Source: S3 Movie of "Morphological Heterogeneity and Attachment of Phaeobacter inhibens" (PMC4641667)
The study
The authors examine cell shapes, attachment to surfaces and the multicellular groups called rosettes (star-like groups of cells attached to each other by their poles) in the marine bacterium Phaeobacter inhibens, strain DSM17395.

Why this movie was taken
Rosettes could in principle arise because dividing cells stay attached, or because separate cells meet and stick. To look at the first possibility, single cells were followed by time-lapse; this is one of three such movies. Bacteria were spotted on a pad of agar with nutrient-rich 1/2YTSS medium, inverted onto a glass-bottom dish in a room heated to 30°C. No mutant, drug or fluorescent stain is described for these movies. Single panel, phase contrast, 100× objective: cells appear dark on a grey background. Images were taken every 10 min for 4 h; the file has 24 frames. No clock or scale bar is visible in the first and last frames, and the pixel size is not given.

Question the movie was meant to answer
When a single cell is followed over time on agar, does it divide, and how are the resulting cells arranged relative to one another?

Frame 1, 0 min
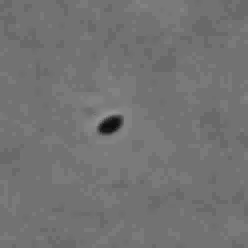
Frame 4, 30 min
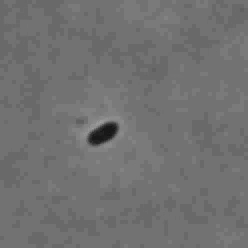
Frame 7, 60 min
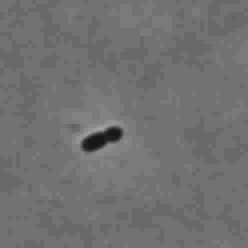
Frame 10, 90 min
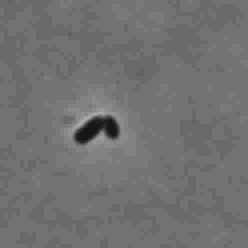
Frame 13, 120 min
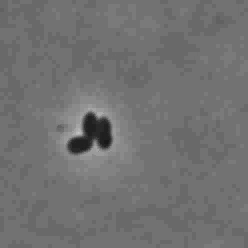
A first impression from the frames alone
The founder seems to lengthen toward one pole only, and its waist forms near where its leading pole used to be. Seen: the faint speck beside the founder moves with it between frames, so it can serve as a rough position marker. Relative to the speck, the nearer founder pole barely shifts from 0 to 60 min while the cell lengthens by well over half. Nearly all of the added length appears at the other end. By eye, the waist at 60 min lies about as far from the speck as the leading pole did at 0 min. The larger sister is then about as long as the original founder, and the smaller sister occupies the added length. Established: several alphaproteobacteria insert new wall at or near one pole and divide by a budding-like process. Wall growth spread evenly along the side, under even friction, would move both poles apart. Inference: the founder may have kept its old body in place and built the smaller sister mostly from new envelope, even though that end is nearly full width and does not look like a thin bud. An anchored pole with ordinary side-wall growth would also hold one end still, but would not by itself put the waist at the former tip position. The notes left polar growth open because they did not use the speck as a reference.

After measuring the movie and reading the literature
One pole stays put; whole cell still lengthens
In two of three filmed marine bacteria growing on agar, one end stayed nearly still while the other moved away, but the dividing waist formed inside the old body and both future daughters kept enlarging, so a stationary end does not show that the cell grows only from its other tip.

The key test, a wall label, is missing, and this movie has one speck to measure against. The polar-growth inference fails the tests that can be run; the displacement behind it is real in two of three founders.

In this movie the founder's near pole shifts 1.6 px from the speck in an hour and its far pole 15.2 px, while the cell lengthens 66%. Fitted slopes are -0.10 and +0.83 px per px of lengthening, so the near pole is nearly, not perfectly, still. It keeps its place until 170 min although its cell divides and turns.

The waist does not mark the old tip. It is first visible at 50 min about 6 px inside it, passes it near 60-70 min and continues outward. Its fractional position is constant, 0.603, 0.597 and 0.600. The near compartment, which an inert old body would keep constant, grows 35% in 30 min; the far one grows 31%, or 26% and 16% if stopped at 70 min.

The siblings separate the two ideas. In S2, against two specks, one pole moves 11.6 px and the other 2.1 px in an hour, yet the waist first appears 12-13 px inside the old moving tip. In S1, which divides equally, both poles move 5-6 px. One-sided movement therefore repeats in one of two siblings, and the waist coincidence in none that can test it.

The best reading is a cell held at one pole that lengthens elsewhere and divides off-centre. The holding is seen; adhesion is inferred. The nearest opened paper reports this displacement in E. coli and P. aeruginosa and traces it to polar adhesion. On its scale of 0 to 0.5, this founder scores 0.36, S2 0.25-0.33 and S1 0.10. A noisier speck detector weakened the S2 value for one speck. Unequal friction from unequal halves is also possible.

The source paper's figures were all opened. None plots the movies, which it uses only to say that dividing cells did not form rosettes. Fig 3 does show a lectin-stained spot at one pole, on the larger side in its clearly unequal septate cell. In both unequal founders here the still pole was also on the larger side. That is a lead, not a test: most small synchronized cells lacked the spot, and the movies carry no lectin.

Where wall is inserted stays open. Dispersed growth and a midcell zone both fit, and Rhodobacter relatives use the latter. What is new is small: a known displacement, in two cells of another species.

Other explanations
Strict far-tip growth with an inert old body (about 5%): predicts a waist at or outside the old tip and a near compartment of constant size. Both fail. It survives only if growth switches to the septum and the waist cuts old wall.
Midcell-zone growth, one- or two-sided (about 40% as wall-growth mode, compatible with a held pole): PMC12130487 shows it in Rhodobacter capsulatus and cites it for R. sphaeroides. Septal growth would enlarge both compartments. One-sided midcell growth alone would not hold a pole to the pad. Not testable in phase contrast.
Dispersed growth (about 55% as wall-growth mode): fits the constant waist fraction over three frames, but so does two-sided midcell growth.
Unequal friction without specific adhesion, for example the larger half dragging more (about 15%): fits 2 of 2 unequal founders with the larger side still and the equal founder nearly symmetric. Against: the pole here stays put after its cell has divided and turned. Not excluded.
Speck tethered to the near pole (about 10% for this movie): a flexible tether should swing with the cell, and the vector holds, but one speck cannot exclude it. Two marks in S2 argue against it there only.
Drift or compression artefact (about 5%): stage jumps up to 13.5 px cancel against the speck; block errors are about 1 px against a 14-15 px effect.

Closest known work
Nearest: PMC5856753 (opened, passages). E. coli and P. aeruginosa between glass and agarose: the centre of a lengthening cell shifts because adhesion is polar, stronger at the old pole. Same displacement and same measure; it has large samples, mutants and laser ablation. Left as new: the same displacement in two P. inhibens founders, without evidence of pole age or adhesin.
PMC12130487 (opened, passages): labelled wall growth; one-sided midcell in R. capsulatus, two-sided cited for R. sphaeroides. Direct wall evidence, other species.
PMC4046655 (opened, passages): Dinoroseobacter shibae divides by binary fission or by budding from one or both poles; shows that budding is plausible in roseobacters; no pole tracking in passages read.
PMC4641667 (source, opened): one-pole polysaccharide; no pole tracking.
PMC8429850, PMC7327166, PMC7822825 (not opened, abstracts only): Caulobacter midcell and Sinorhizobium new-pole growth.

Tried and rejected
Against the reading, or dropped: (a) Waist before 50 min: minimum runs to the search edge; unusable. (b) Speck detector with cell masking: S2 spacing wandered by several px and S1 asymmetry came out 0.28±0.14 to 0.32±0.14 (0.10-0.13 without frame 1); repeated with the a check detector in a check, whose S2 spacing is stable. (c) Skeleton tracking in a check lost specks in S2 and at main frame 9. (d) My earlier pole-midpoint asymmetry of 0.40-0.49 is replaced by the lower area-centroid value, 0.36. (e) Equal growth of compartments is approximate: S1 +33% and +42%; main to 70 min +26% and +16%. (f) Background as a pad reference: shifts did not consistently match the speck. (g) S1 after frame 6 bends, so pole distances were not used. (h) S2's still pole beyond 70 min was viewed, not quantified. (i) Sister width difference, about 1 px: no thin bud.

